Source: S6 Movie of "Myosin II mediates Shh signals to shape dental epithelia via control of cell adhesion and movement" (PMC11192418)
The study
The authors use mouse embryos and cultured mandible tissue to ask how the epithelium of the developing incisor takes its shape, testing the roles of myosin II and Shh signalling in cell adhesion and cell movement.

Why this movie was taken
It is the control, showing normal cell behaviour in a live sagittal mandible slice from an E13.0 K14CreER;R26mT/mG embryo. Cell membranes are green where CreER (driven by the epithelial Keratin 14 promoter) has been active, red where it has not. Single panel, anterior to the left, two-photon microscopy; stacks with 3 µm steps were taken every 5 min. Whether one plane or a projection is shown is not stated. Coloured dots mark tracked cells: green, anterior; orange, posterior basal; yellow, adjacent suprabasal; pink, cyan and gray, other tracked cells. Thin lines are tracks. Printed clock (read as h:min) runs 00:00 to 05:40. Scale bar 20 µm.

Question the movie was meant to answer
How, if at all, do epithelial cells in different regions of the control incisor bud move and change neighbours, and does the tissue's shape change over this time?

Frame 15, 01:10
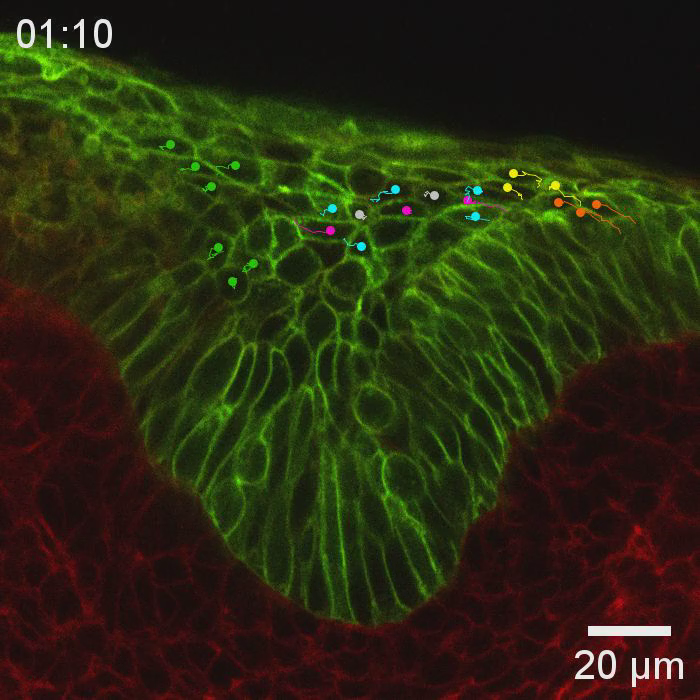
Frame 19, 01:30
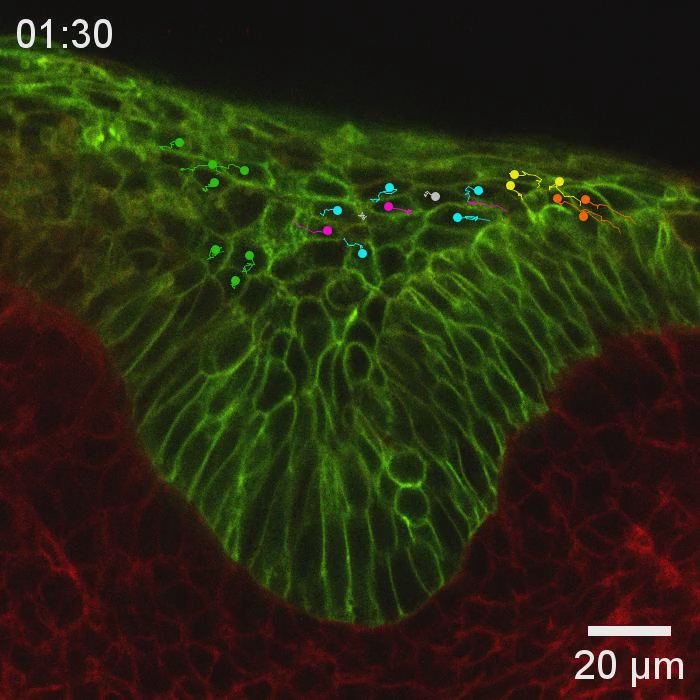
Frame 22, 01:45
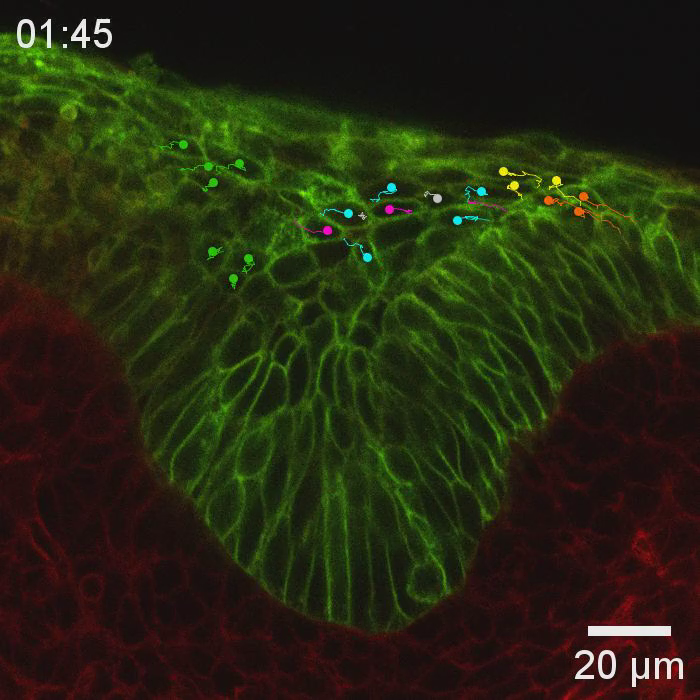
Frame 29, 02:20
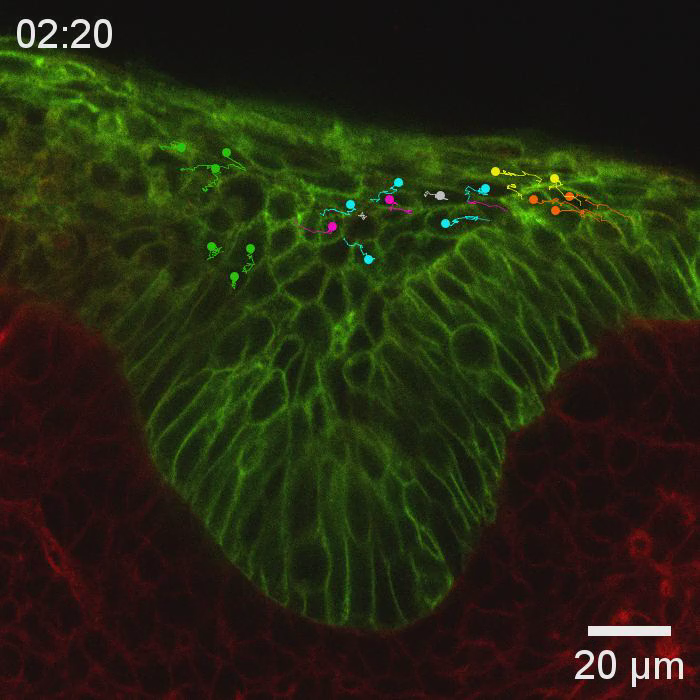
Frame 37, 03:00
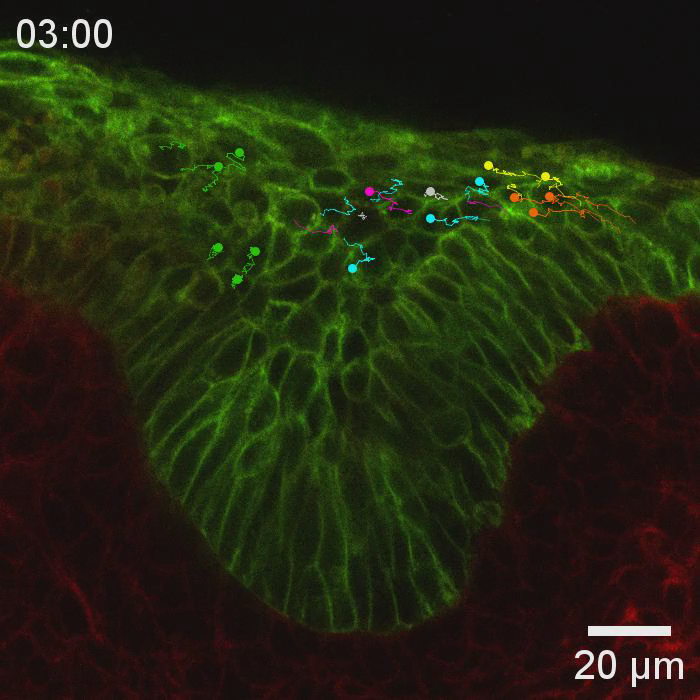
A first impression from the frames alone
One core seam repeatedly concentrates membrane before round bodies appear there. Seen: a bright membrane vertex lies on the seam at about 01:05-01:30. Patchy membrane lies near it at 02:20-02:50, a compact bright punctum persists at 03:10-03:45, and clumped membrane follows from 04:05. Round bodies of about 5-7 µm appear from 04:20 and are gone by 05:25. At 04:55-05:05 one body is filled with signal while neighbours are hollow rings. The earlier notes treat the clump and bodies as a late event, but the seam is unusual for hours beforehand. Inference: this could be slow compression, death and clearance of a core cell where the two walls converge, or a junction-rich seam or midbody remnant that later breaks up. Established: early tooth buds contain signalling centres, and tooth signalling centres can later be removed by apoptosis; nothing here identifies this site as one. Continuity between the separate bright features is not proven.

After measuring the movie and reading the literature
Bright seam and later round bodies seem separate
In one movie of a normal mouse tooth bud, a point in the core stays unusually bright for hours, but the three round bodies seen late lie 13 to 24 µm from it and probably come from another cell, although neither cell death nor the three-dimensional link could be tested.

The link proposed by the first reader needs the z-stacks, and cell death needs a marker; neither exists here. What follows rests on one movie, one site and three bodies.

Seen: a bright membrane point on the midline seam of a normal incisor bud. A region of 1.6% of the bud, chosen after looking, holds the strongest local spot in 43 of 53 frames. It is not first in 10. Contrast peaks at 10-13 SD in frames 39-46, against about 5-6 for other junctions. Its duration is ordinary: other junctions last nearly as long, and at a stricter threshold its track splits. It starts beside a rounding cell and later lies on or near a two-cell border. A crowded junction is my inference; a midbody may add to the compact late spot.

Seen: three closed round bodies, mostly 4-6 µm, clear from frames 54-55, after membrane froth and a bright ring. All 3 lie 13-24 µm from the punctum, deeper, and two are more anterior. A bright-walled cell is still visible at the punctum site in frames 63-67. This favours two separate events. One measurement goes against it: in frames 49-57 bright seam spots also lie close to the bodies, so I put separation at 75%.

Two details weaken. One and the same body is filled, hollow, filled and hollow again, and frame 59, the first hollow one, has surroundings shifted towards later frames. That suggests section jitter, although only 1 of 3 body pairs shows the expected opposite change. By frames 65-67 the surroundings no longer match frame 53, and the left ring is still there in frame 65, so clearance is not shown.

Death of one cell fits best (60%), untested. Against it, the source paper counts 0% TUNEL in basal and suprabasal layers of three E13.5 controls, and its E12.5 control image shows only superficial signal, although its text gives 12.5 positive cells per section at E12.5. Blebs or cell caps remain possible (35%).

The sequence repeats in 0 of 5 other movies. By eye, small vesicles appear in 1 of 3 other controls (S1) and a ring within a cell outline in the mutant (S7); bright vertices appear in S1 and S8. S9 was checked only coarsely.

The source text passages and Fig 5, S4, S5 and S6 Figs describe neither feature; Fig 7 was not opened. The nearest paper opened, PMC8250436, already reports sparse apoptosis in incisor epithelium; PMC8126415 reports it in the molar initiation knot. What remains is one unmarked live example, of low interest.

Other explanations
One slow compression, death and clearance at the bright point (first reader): 12%. For: same midline, brightening first, bright membrane from the point towards the bodies in frames 49-57. Against: 3 of 3 bodies 13-24 µm away; froth and ring arise in a deeper, more anterior cell region; a bright-walled cell at the punctum site is still seen in frames 63-67 (its identity across plane changes is unproven).
Midbody or remnant as the punctum, frames 39-46 only: 25%. For: compact, on a two-cell border near an earlier rounding cell. Against: a bright spot exists while that cell is still rounding; sisterhood unproven.
Bodies are blebs, caps of intact cells or cells cut at another level: 35%. For: disc and ring alternate with section, no marker, TUNEL-negative controls. Against: 3 small closed circles after membrane froth.
Signalling-centre removal by apoptosis: 3%. The Shh domains in S4 Fig are anterior-superficial at E13.0 and near the tip at E13.5; no marker in this movie.
Imaging artefact for existence of the features: 3%. Plane change does plausibly explain the filled/hollow switching and disappearance.

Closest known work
Nearest opened: PMC8250436 (review, passages read): few apoptotic cells in early incisor thickenings, later in superficial dental lamina and inner dental epithelium, and apoptosis at the tip of the forming incisor. Same process and tooth; differs in being a review of fixed material and not describing a midline seam. PMC11192418 (source, passages): control TUNEL, fixed. PMC8126415 (passages): molar initiation knot silenced by apoptosis, with live imaging and cleaved caspase-3; different tooth and site. Openings only, as leads: PMC11390485 (hair follicle stem cells clear corpses), PMC4784948 (intercalation contracts the placode canopy). Left as new: only one live, unmarked example of possible cell break-up in the core of a normal E13.0 incisor bud.

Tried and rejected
Ring detection across movies scored ordinary cell outlines as highly as bodies, so it gives no absence or rate; an earlier version returned nothing. Correlated filling between bodies as a test of plane jitter: only 1 of 3 pairs went the expected way. Persistence as proof of a special seam: other junctions last 53, 48 and 40 frames. Cavity at the dark triangle: 28-31 against 16 outside the tissue and 30-38 in another dark cell, so a cell profile is at least as likely. Odd-coloured debris: colour ratio normal.

